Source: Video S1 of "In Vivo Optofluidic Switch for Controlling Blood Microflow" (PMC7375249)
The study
The authors use scanning optical tweezers (1064 nm laser, steered rapidly between several trap points) to hold, arrange or rotate the fish's own red blood cells inside vessels of living, anaesthetised adult zebrafish (90 days old), and ask how this affects local blood flow.

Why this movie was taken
It is the example in which traps are placed where two vessels meet, branch I (about 7.5 µm wide in the matching figure) and branch II (about 24 µm). It is a single-panel, unstained, greyscale transmitted-light view through a 60x water objective; there is no fluorescent marker, and the laser itself is not marked by any colour. Printed arrows name the branches and the blood flow direction; a dashed outline marks the trap site, and 'Switch state: ON/OFF' is the authors' own annotation. The camera ran at up to 60 Hz; the movie is labelled as played at x1.5 speed. No clock or scale bar is visible in the frames supplied.

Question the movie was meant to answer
How do red cells at the junction, and movement of blood in each branch, behave with the laser traps on or off?

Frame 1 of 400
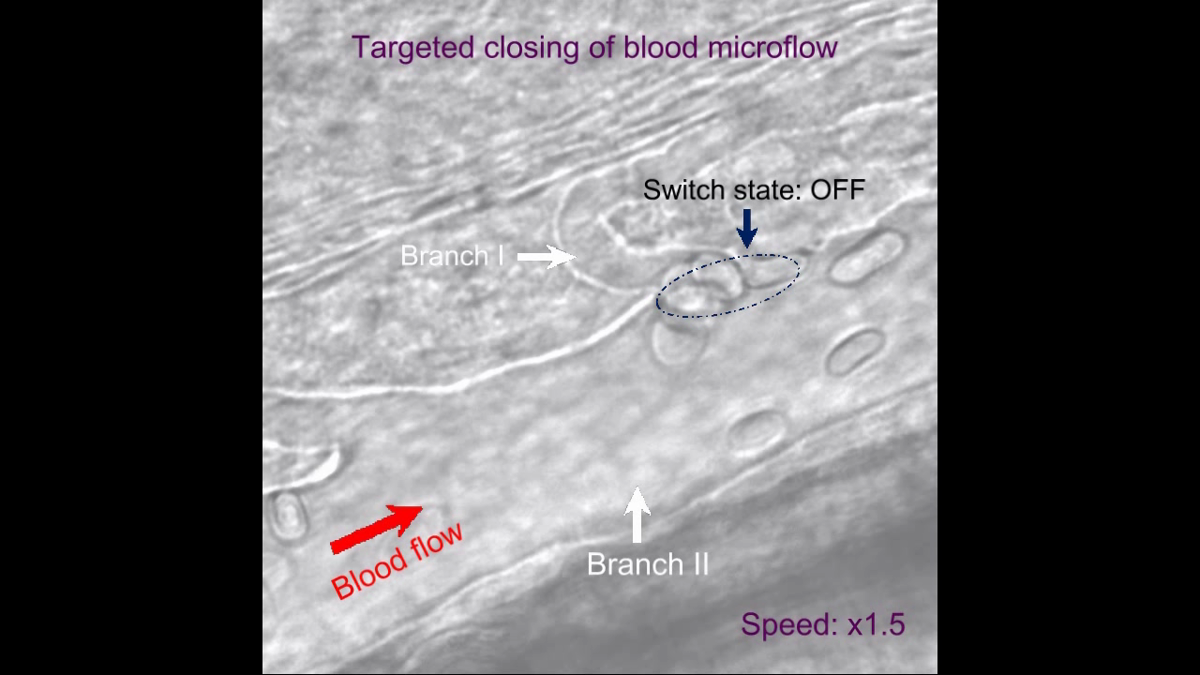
Two microvessels of a living adult zebrafish meet here: narrow branch I curves round to open into the wider branch II, where the printed arrow gives the direction of flow. Each is a tube of thin endothelium carrying plasma and red cells, driven by pressure from the heart. Fish red cells are nucleated, flattened ellipsoids that deform readily; with no stain, they stand out because they refract light differently from plasma. Branch I, at about 7.5 µm, is roughly one red cell wide, so a few cells lodged at its mouth could add great resistance, while branch II, about 24 µm, leaves room for blood to pass. The experiment asks whether optically held cells can act as such a local plug.

At this moment about three red cells crowd together at the junction, overlapping within the outlined trap site, and a rounder cell touches their branch II side. Downstream, three separate oval cells lie in branch II with clear plasma around them. The crowding fits a plug held by the traps, but cells could also bunch briefly on their own at a junction. "OFF" may mean that branch I is closed rather than that the laser is off, and one still frame cannot show whether blood is moving in either branch.

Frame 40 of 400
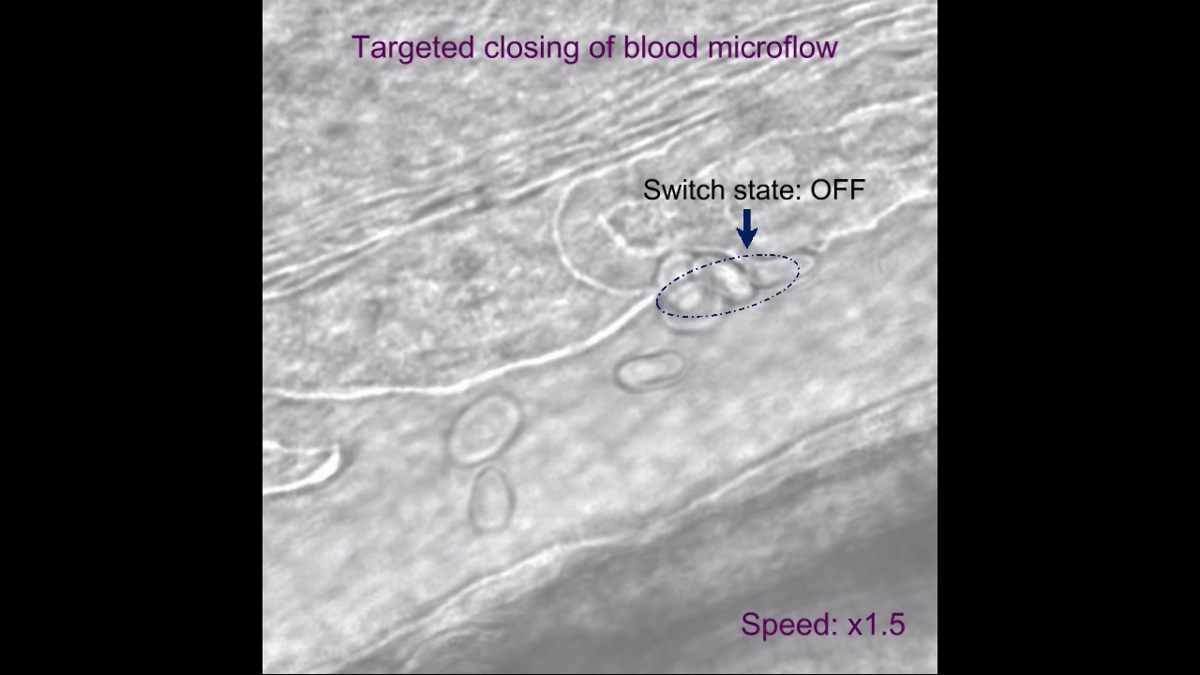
Branch II keeps carrying blood while the red cells at the mouth of branch I stay put. The free cells in the wide vessel are replaced again and again by new ones, seen face-on or edge-on as these flattened ellipsoids turn in the flow. They come in uneven groups with nearly cell-free plasma between, perhaps just irregular spacing.

The rounder cell that touched the cluster has gone, so it was probably passing by. The clustered cells remain despite the neighbouring stream, which supports optical holding, although wedging or adhesion could also keep them there. They are not rigidly fixed: the middle cell now shows a narrower, tilted profile, and as it turns, a rounded cell on the branch I side, only faintly outlined at the start, comes into clear view behind it. This cell is probably stacked against the plug from branch I. The bend behind it holds no visible red cells, so no queue has built up there. No cell visibly passes the junction from branch I, consistent with "OFF" meaning closed, but plasma could still leak past unseen.

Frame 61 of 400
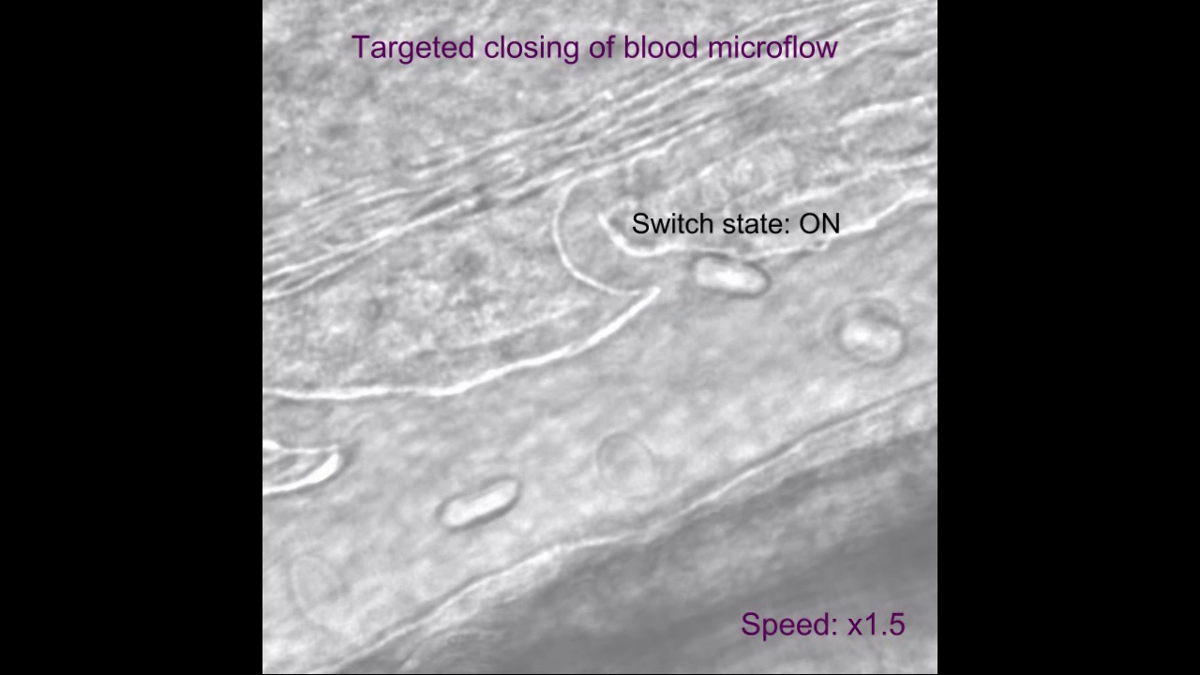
The plug comes apart early in this interval, and the mouth of branch I then clears in two stages. The crowded red cells, which had kept their places until now, loosen together within a few frames: they turn to lie along branch II's stream and leave one after another along its downstream wall. Losing several neighbours at once, after so long beside the moving stream, fits weakened or moved traps better than chance loss, although the outline and "OFF" remain printed long afterwards.

One pale cell, the one stacked on the branch I side, stays in the mouth. It creeps forward and turns edge-on while free red cells stream past, and when the label turns to "ON" it is emerging beside the downstream lip. Its passage from the branch I side into branch II is the first hint that branch I drains this way. It moves smoothly, without a jump at the label change, so the label does not mark the exact moment of release. The slow exit may reflect a trap still acting, wall contact or weak initial flow in branch I. The clean departure of the whole cluster makes firm adhesion or lasting wedging less likely. No other red cell follows in the bend, so renewed flow is not yet shown.

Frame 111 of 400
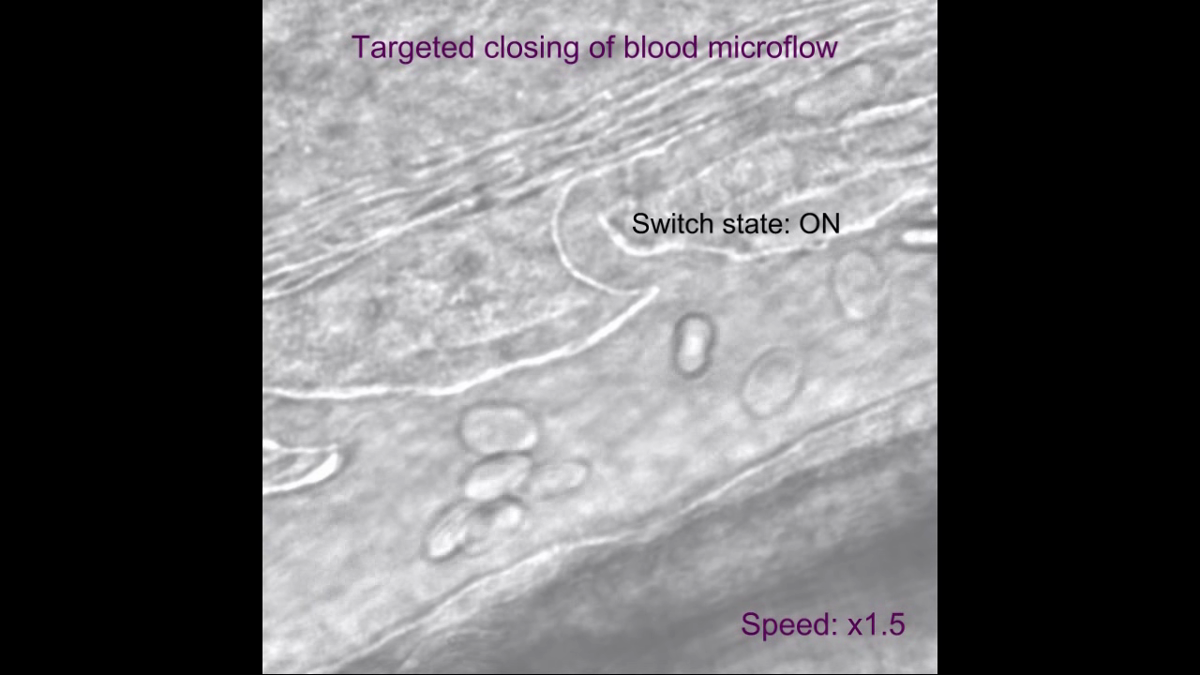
Branch I resumes delivering red cells, after a delay. The last plug cell first slides away along the branch II wall, and for roughly twenty frames the mouth, bend and upstream course hold no visible red cells. Sparse supply or slowly recovering flow could explain this; plasma flow is unseen. From about frame 88 red cells come down the upstream course, and cells then repeatedly cross the bend and mouth into branch II, two of them almost together at frames 90–93. This order shows that branch I drains into branch II.

One cell arches round the lip at frame 98 and lies straight again once outside, probably by elastic recoil of its membrane and cytoskeleton. Several turn upright or bunch beside the downstream lip as they meet the wide stream, but none lodges, although the geometry is unchanged. That strengthens the case that the earlier plug needed optical holding rather than spontaneous jamming or a sticky wall.

Red-cell supply in branch II remains uneven. About five cells now approach the junction close together from upstream, after much sparser moments. With no trap marked there, this is probably a passing bunch, partly overlapping at different depths, rather than a new plug.

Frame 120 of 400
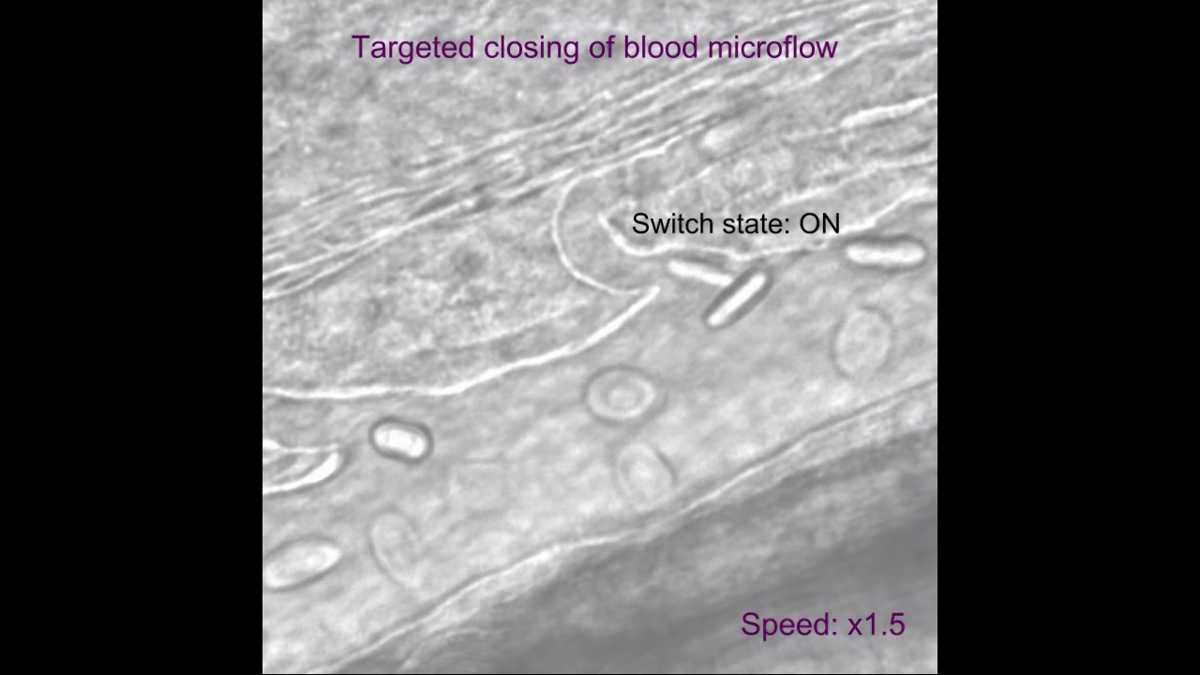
Branch I goes on discharging red cells one by one. Some can be followed from image to image: an elongated cell lies in the bend, then in the mouth, and then just outside in branch II, with a second close behind it. Later cells repeat the passage, and at the end one occupies the mouth while another turns at the downstream lip. The order confirms that branch I drains into branch II. Other cells appear along the upstream course, the supply from which these arrive.

In the bend the cells nearly span the lumen and lie along its axis, some visibly curved to fit. This probably reflects confinement and the flexibility of the membrane and its supporting cytoskeleton, and shows why a few held cells could obstruct the branch. The mouth is occupied, then empty again, so these are transient passages rather than a renewed plug. Cells leaving the mouth often swing upright, probably because branch II's faster plasma catches their leading ends while the near-wall flow holds back the rest. In branch II, cells still tumble past, now joined by branch I's output.

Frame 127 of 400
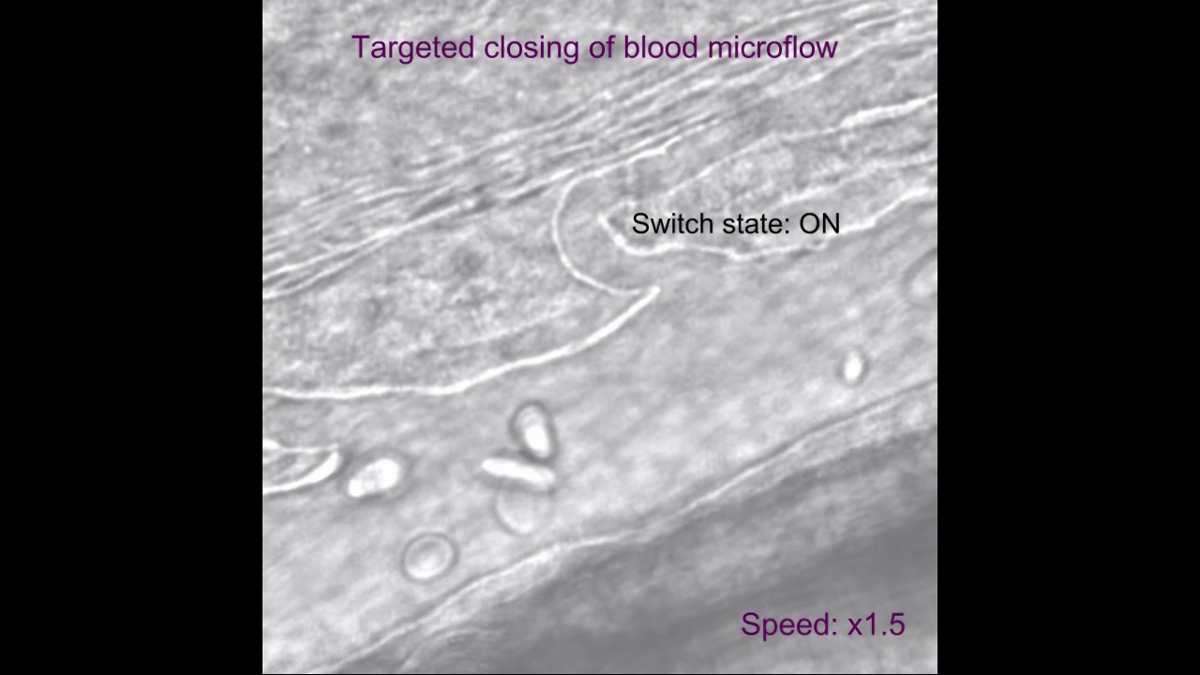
Branch II carries blood past the open mouth in the same direction as branch I discharges, so the two streams merge. One group of three cells keeps its arrangement as it moves from beside the tissue spur between the vessels toward and past the opening, which shows that cells lying alongside the spur are upstream of the mouth. The two cells last seen in and just outside the mouth of branch I turn beside the downstream lip for a few images, then leave along the branch II wall, consistent with drainage into branch II.

Branch I itself then shows no clear red cells. With its mouth still empty, this probably reflects intermittent supply from upstream rather than renewed closure, though plasma flow remains unseen.

The followed group advances farther with each step, but this need not be the heart's pulse: successive frames span one, two and then three camera intervals, and the cells advance nearly in that ratio, so branch II's speed changes little here. One small, compact profile travels with the group, either a red cell viewed end-on or a thrombocyte.

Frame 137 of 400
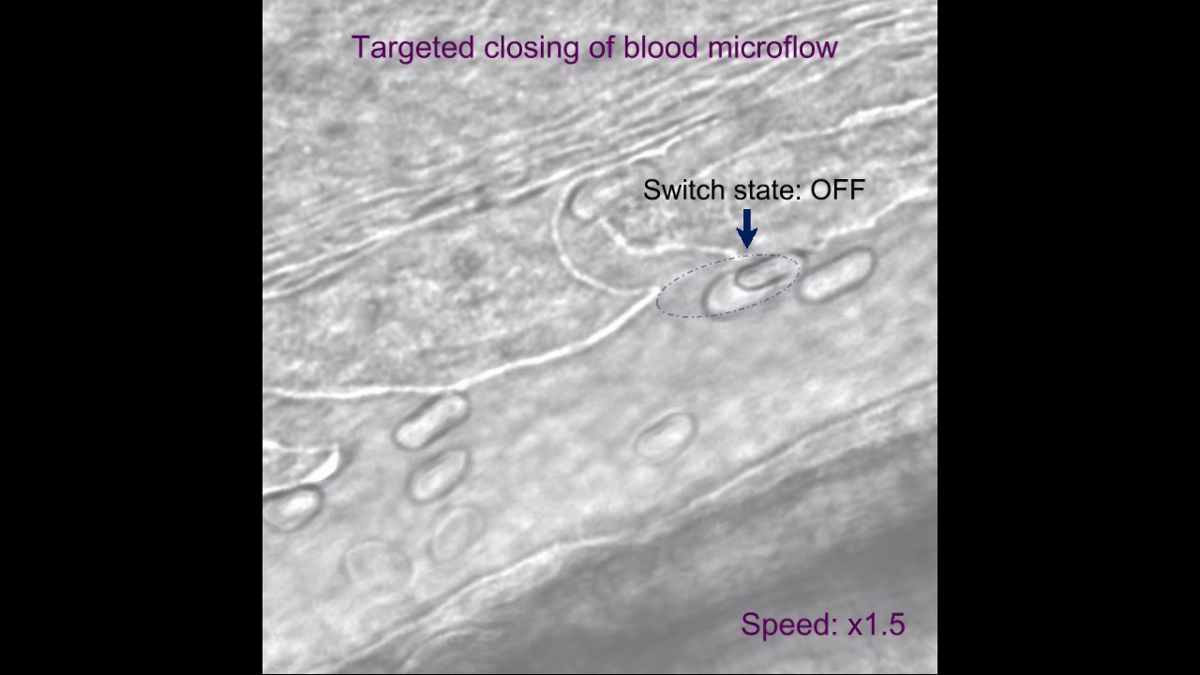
The traps begin rebuilding the plug from red cells arriving at the junction. Before that, red cells again enter the bend of branch I, which supports intermittent supply rather than closure as the reason it looked empty. Once the trap outline appears, one elongated cell lies at the mouth. Next, two lie end to end along the outline while the bend empties, so the second may have come from branch I, though branch II is also a possible source. When the label turns to "OFF", two overlapping cells occupy the outline's downstream part and another touches its end.

This order fits "OFF" meaning closed with the laser on. Red cells refract light more strongly than plasma, so focused light draws them in against the drag of flow. The held cells still shift, and a gap remains beside the spur tip, so the seal looks incomplete. Another cell now sits in the bend, but whether it has stopped is not yet clear. Branch II keeps exchanging its free cells, so any blockage is local.

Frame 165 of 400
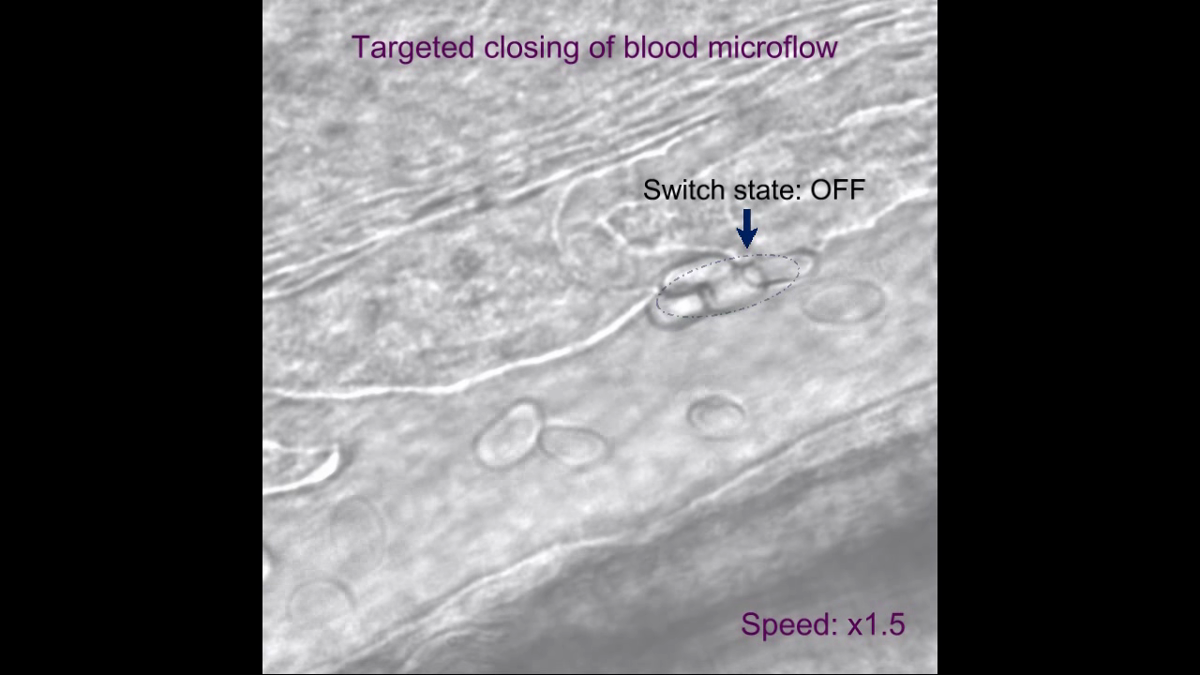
The held red cells close into a more complete plug, and branch I begins to back up behind it. For roughly the first ten frames the barrier leaks: elongated cells still cross the bend, enter the gap beside the spur tip and slip past the held cells into branch II. One fills the gap briefly, then it is open again. The seal comes when a free branch II cell reaches the spur tip and, in the next image, a cell lies held there, while the nearest branch I cell is still in the bend. The traps have thus almost certainly captured it from branch II. The new chain, end to end along the mouth, persists while free cells in branch II are continually replaced. The oblique mouth therefore seems to need several held cells.

A pale cell from the bend then moves up slowly behind the chain and comes to overlap its branch I side, supporting the earlier suggestion of stacking. Another stays in the bend as a faint, broad outline, where elongated profiles lay before, perhaps because slower flow aligns cells less. The spur-side cell now bulges slightly into branch II, probably pushed by pressure from behind, though trap adjustment could do the same. Red-cell exit appears blocked; plasma leakage remains possible.

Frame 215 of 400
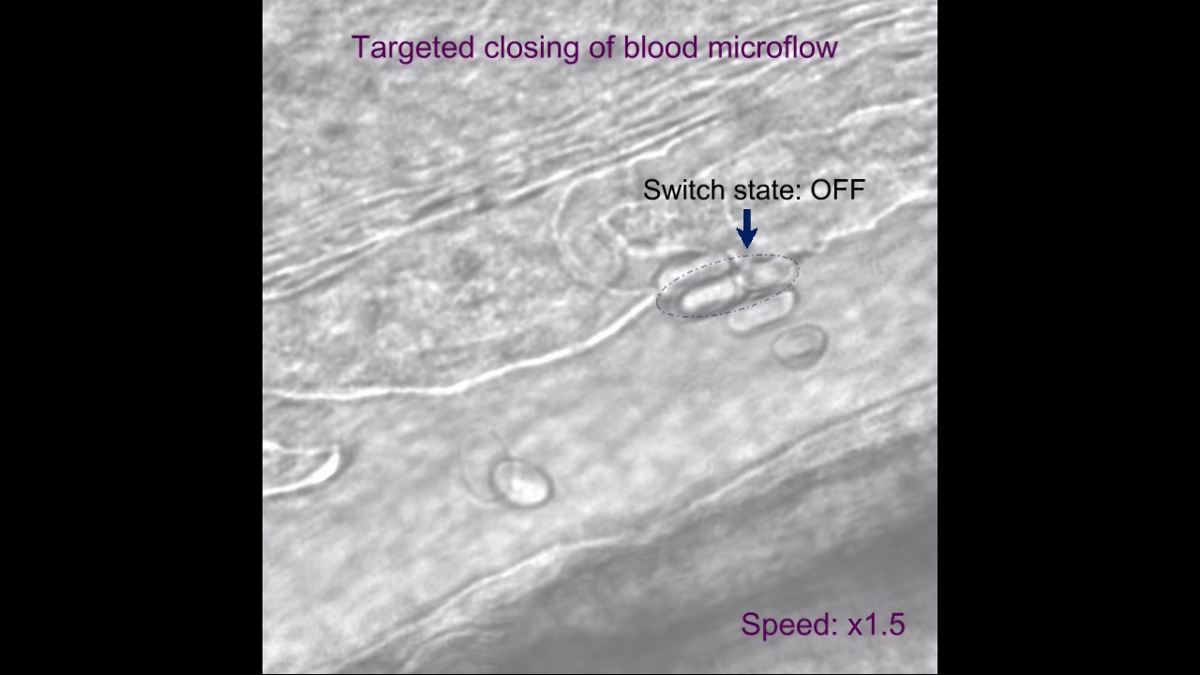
The plug sheds one red cell, then settles into a tighter arrangement that keeps branch I blocked. The cell at its downstream end gradually slides beyond the trap outline along the branch II wall, then disappears, probably dragged free by the passing stream once the trap no longer held it well. The middle cell shifts into its place. The spur-side cell now shows a longer profile and lies within the outline, so its earlier bulge was a temporary adjustment rather than the start of a breach. The barrier is therefore a dynamic chain, balancing optical force against drag and pressure from branch I.

Behind it, a broad, rounded cell outline stays in the bend across successive moments, strengthening the evidence that branch I's red cells have stalled; plasma leakage remains possible. Branch II still exchanges its cells, from a dense group to near-empty plasma. A late pair skirts the plug and reaches its downstream end, probably slowed near the held cells but not captured.

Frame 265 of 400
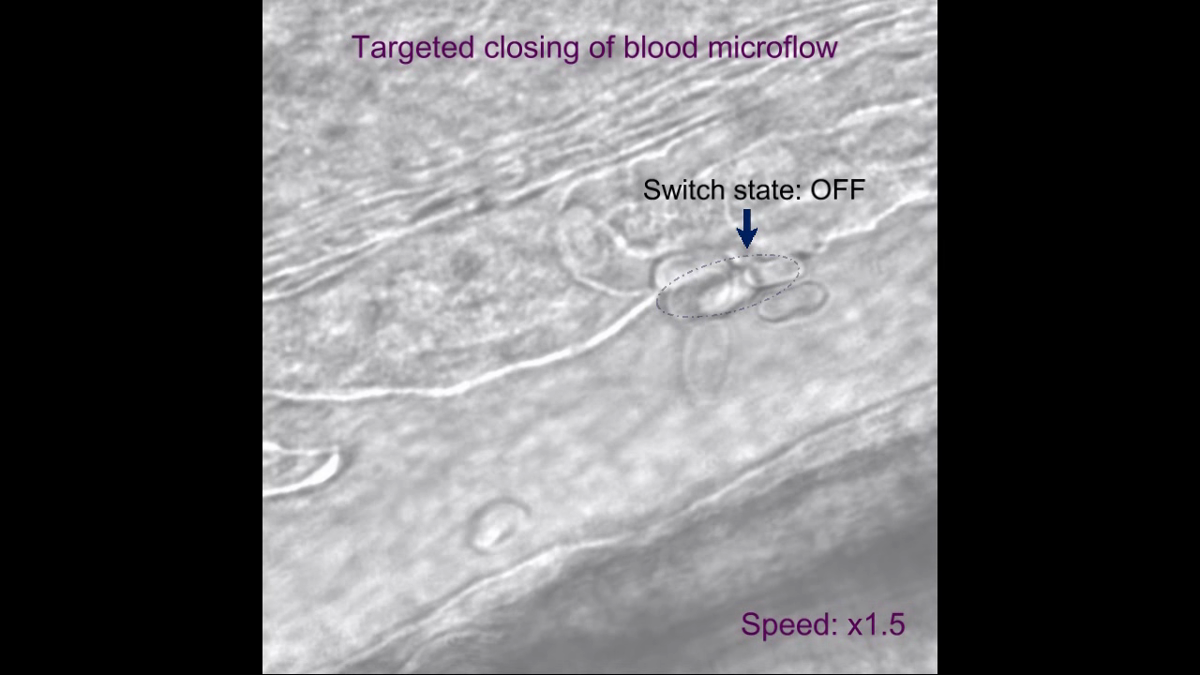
The optically held plug stays in place, and branch I remains stalled behind it. The same chain of red cells spans the mouth at every sampled moment, with another cell still stacked on its branch I side. Early on, the spur-side cell's bright profile shifts slightly downstream and its border with the next cell becomes curved and overlapping, so the two are probably pressing together or tilting within the traps. No cell leaves or joins the chain, making this phase steadier than the earlier shedding.

In the bend, one rounded cell keeps nearly the same position while its outline changes only modestly, consistent with slight rocking or deformation under residual pressure. Plasma seepage remains possible.

Branch II still replaces its free cells between moments. The pair beside the plug soon goes, supporting passage rather than capture. Late on, an elongated cell lies along the plug's downstream side at two successive moments; it may be one cell slowed there, or two different passers-by.

